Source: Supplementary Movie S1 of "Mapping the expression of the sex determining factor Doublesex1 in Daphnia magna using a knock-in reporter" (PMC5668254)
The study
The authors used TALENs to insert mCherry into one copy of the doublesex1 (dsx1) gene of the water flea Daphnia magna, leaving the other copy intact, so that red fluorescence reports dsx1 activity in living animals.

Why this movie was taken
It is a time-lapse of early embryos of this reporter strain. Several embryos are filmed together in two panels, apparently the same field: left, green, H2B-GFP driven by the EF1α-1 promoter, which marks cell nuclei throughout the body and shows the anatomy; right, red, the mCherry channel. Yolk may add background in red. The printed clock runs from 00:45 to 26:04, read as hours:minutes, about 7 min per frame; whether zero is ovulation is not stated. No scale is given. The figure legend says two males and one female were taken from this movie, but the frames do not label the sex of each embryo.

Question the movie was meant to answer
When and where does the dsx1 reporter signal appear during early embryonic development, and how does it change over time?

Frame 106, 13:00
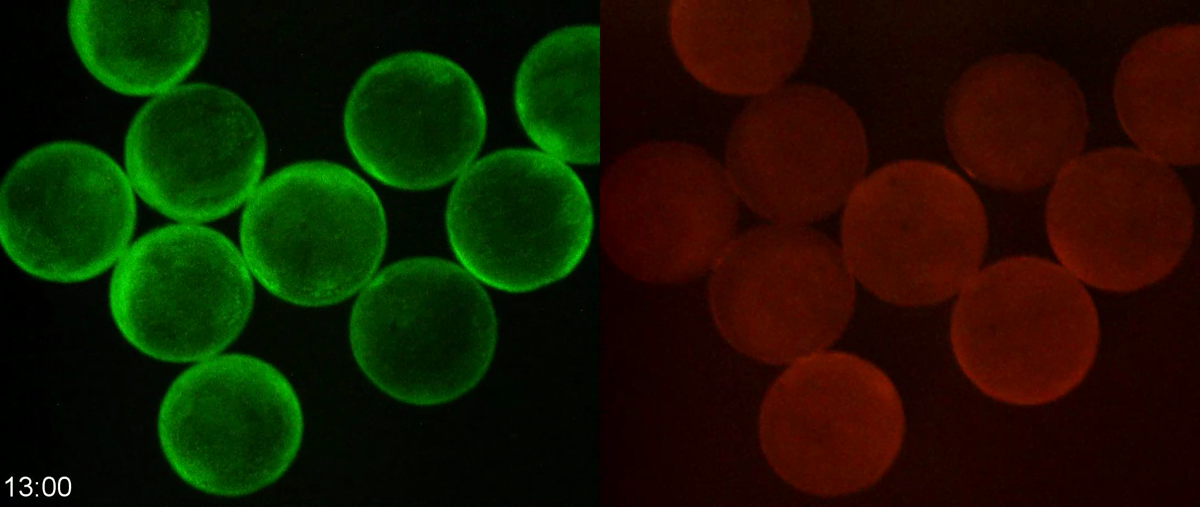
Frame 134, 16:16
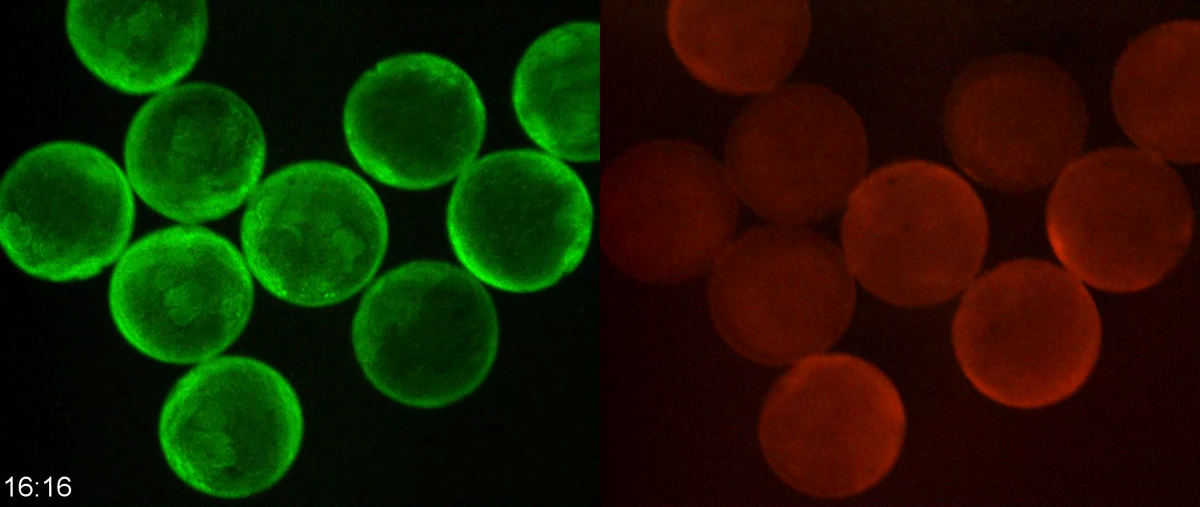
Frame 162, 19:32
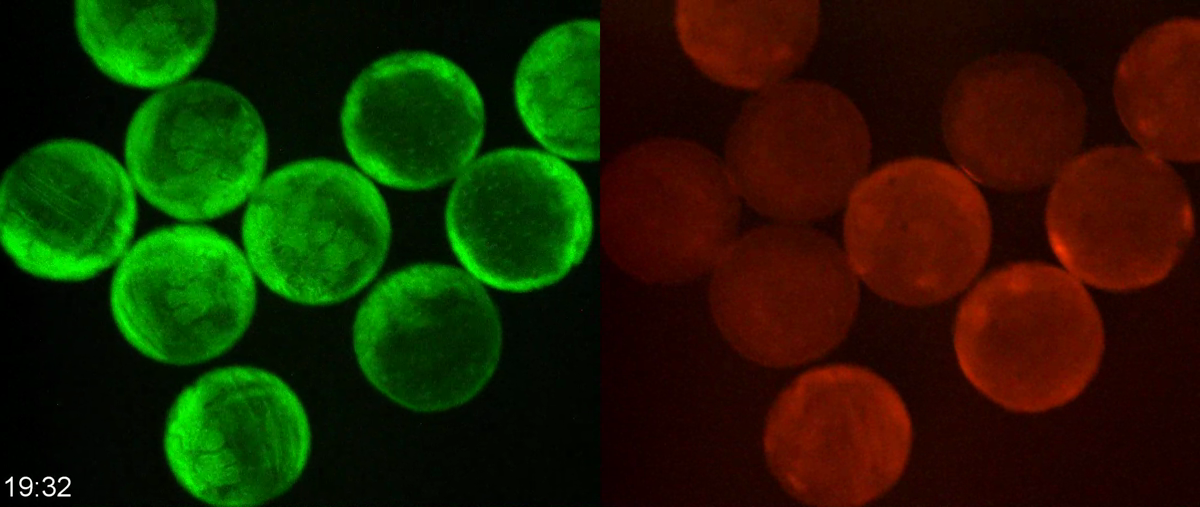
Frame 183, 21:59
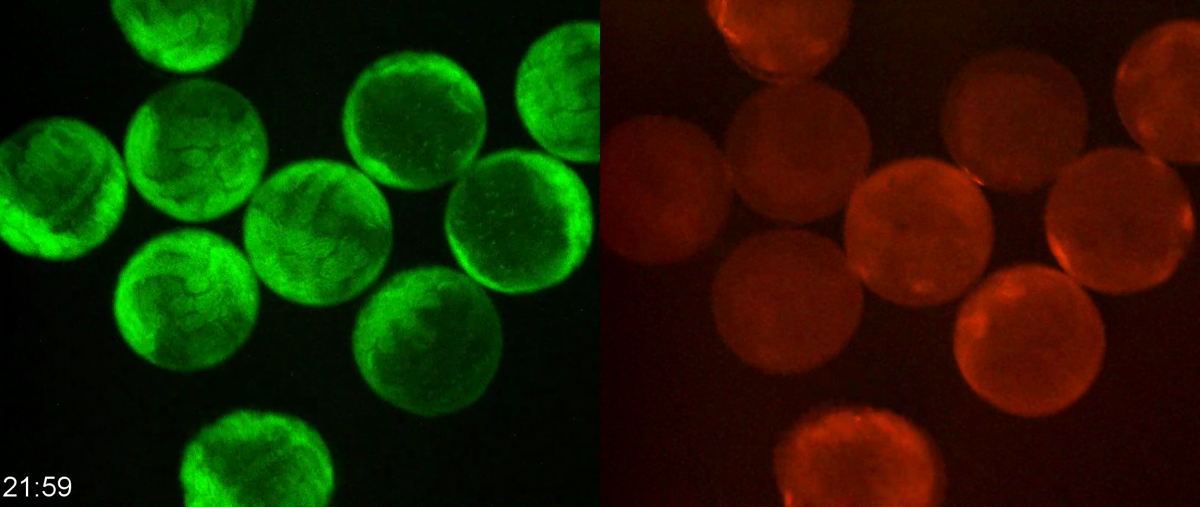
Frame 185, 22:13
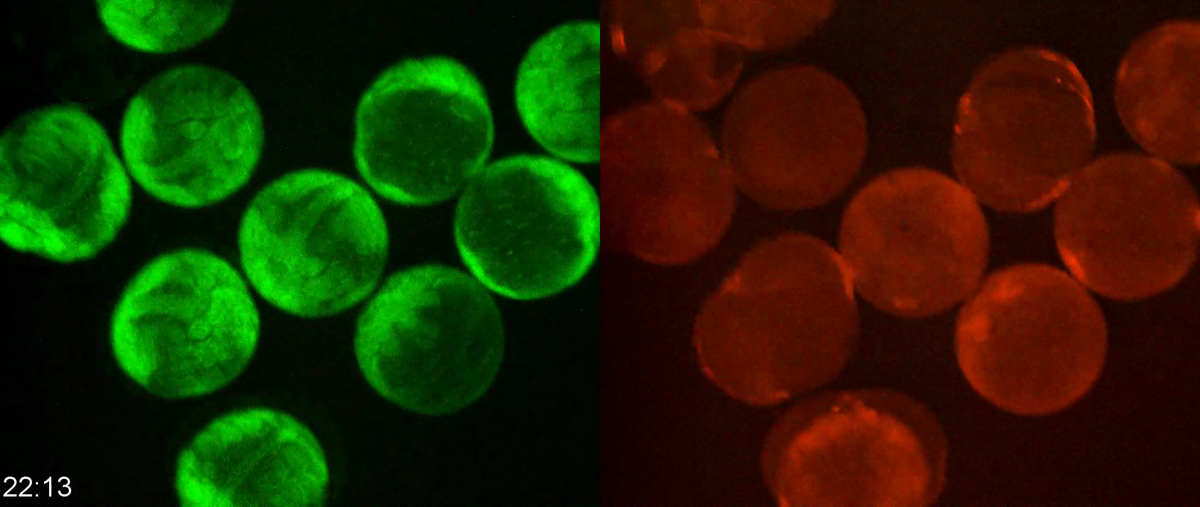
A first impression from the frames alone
A localised dsx1 reporter population seems to travel along the edge of the embryo and end at the tail. Seen: a bright mCherry rim arc grows from about 12:00-12:46, creeps along the rim until about 16:16, stays while the embryo is smooth, and a strong focus lies at the blunt end, opposite the head, after shedding. Other foci appear across the egg, so one embryo carries two separate domains. Known: in males of this strain, labelled cells have been reported to move from the blastopore toward the posterior growth zone (PMC9043111). Inference: arc and tail focus may be one migrating lineage. A migrating somatic group would be an unusual way to deliver sexual identity to later-forming segments. Turning of the embryo and the 22:55-23:09 shedding break the continuity, so identity of arc and tail focus is not proven.

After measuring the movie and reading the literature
Male-gene glow gathers at tail, already reported
The glow reporting the male sex gene dsx1 brightens in place at one edge of this water-flea embryo and probably marks its future tail; a short shift along the edge appeared in only three of ten males measured, and the authors already describe such movement.

Male Daphnia embryos switch on dsx1 before any male organ exists. The first reader saw a glowing arc creep along the rim of the right-hand embryo and asked whether it is a migrating lineage that ends at the tail. The deciding test, following labelled cells, cannot be run on this movie: nuclei are not resolved and nothing was photoconverted.

The arc is real and belongs to the reporter. It is strong in 4 of 4 reporter males measured here and in 6 of 6 males of Movie S2, and weak in 2 of 2 measured reporter-negative males and 3 of 3 measured females (identities).

In the named embryo it does not travel. Tracked back from its clear peak, it stays near 201-219 degrees from first appearance and at 198-204 degrees from frame 114 to about 22 h. It brightens in place. A forward tracker had suggested an earlier 50-degree shift, but at a signal level where the controls also wander, so I do not count it.

Across both movies, 3 of 10 reporter males show a rim shift larger than the turn of the nuclear pattern: the bottom embryo here (30 degrees) and two S2 males (63 and 45 degrees), at about 11-15 h. Seven show no usable shift, which view angle may partly explain. GFP texture is an imperfect landmark, because the tissue bearing it also moves.

What moves in those three is open. Signal behind the front does not clear, apart from small dips. In one of the three, an H2B-GFP-rich sheet visibly spreads with the front, as expected if internal cells spread towards the posterior (PMC4108089). Spreading tissue, successive switching on, or a migrating cluster leaving stable mCherry behind all remain possible.

The link from arc to tail is likely but inferred. The embryo rolls at frames 186-194; the left focus fades and returns, and from frame 201 it lies at the blunt end opposite the head. A proctodeum signal at 14 and 24 hpo, separate from the first antennae, is shown in Fig. 7, so two domains in one embryo are expected.

The idea itself is in the source paper: movement of a cluster to the posterior, doubt about merging, and progenitors supplied from the posterior growth zone, with arrowheads in Fig. 8. The 2022 review repeats it. The supplement shows the Fig. 8 embryos come from S2, not S1.

I score it as known. What remains is a small caution: the named arc is stationary, and 'migration' in the males that shift could be the edge of an expanding domain. Labelling at about 11 h, before the arc settles, would test it.

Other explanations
1. Switching on in place in the right embryo: best fit there, about 85% for that embryo.
2. Widening domain carried by spreading mesendoderm, in the 3 moving males: about 40%; co-advancing GFP sheet in 1 of 3, posterior-biased spread of internal cells in fixed embryos (PMC4108089). Cause untested.
3. Activation wave without cell movement, in those 3: about 30%; fits lack of clearing. Not separable from 2.
4. Distinct migrating cluster, as the paper says: about 30%.
5. Whole-embryo rotation: does not explain 3 of 3 shifts (GFP +6 against -30, +13.5 of 63, -9 of -45), but step correlations fall to 0.82-0.85 and GFP-bearing tissue itself moves, so texture is an imperfect landmark. Rotation does confuse frames 186-201.
6. Yolk, edge or bleed-through: under 3%; 2 of 2 measured negatives lack the arc.
7. Tail focus is a different population: about 20%.

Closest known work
Nearest: PMC5668254 (source, opened): same strain and movie, same claim of anterior-to-posterior movement and tail accumulation. Left as new: only angle measurement against GFP texture, with 3 of 10 males showing a shift, and the fixed arc in the named embryo.
PMC9043111 (opened): review restating movement from blastopore to posterior growth zone, merging unclear; same data.
PMC5667737 (opened): reporter in posterior growth zone at 20 hpo; thoracic cells 'may be supplied' from it; endpoint only.
PMC4108089 (opened): staging; internal cells spread more posteriorly; no dsx1.
PMC7458346 and PMC12286036 (opened): same reporter, later stages in the passages read.

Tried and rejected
Early 50-degree shift in the right embryo (forward tracking) withdrawn after backward tracking and control tracking. Creep until 16:16 in the right embryo rejected. Forward tracking of S1 lower-right and some S2 males locked on noise or the wrong peak and was replaced by backward tracking. Fixed-reference GFP alignment of S2 hit its limits in some early blocks and was replaced by stepwise alignment. Bleed-through, saturation and duplicate frames tested and not found. Movie S3 could not be opened.

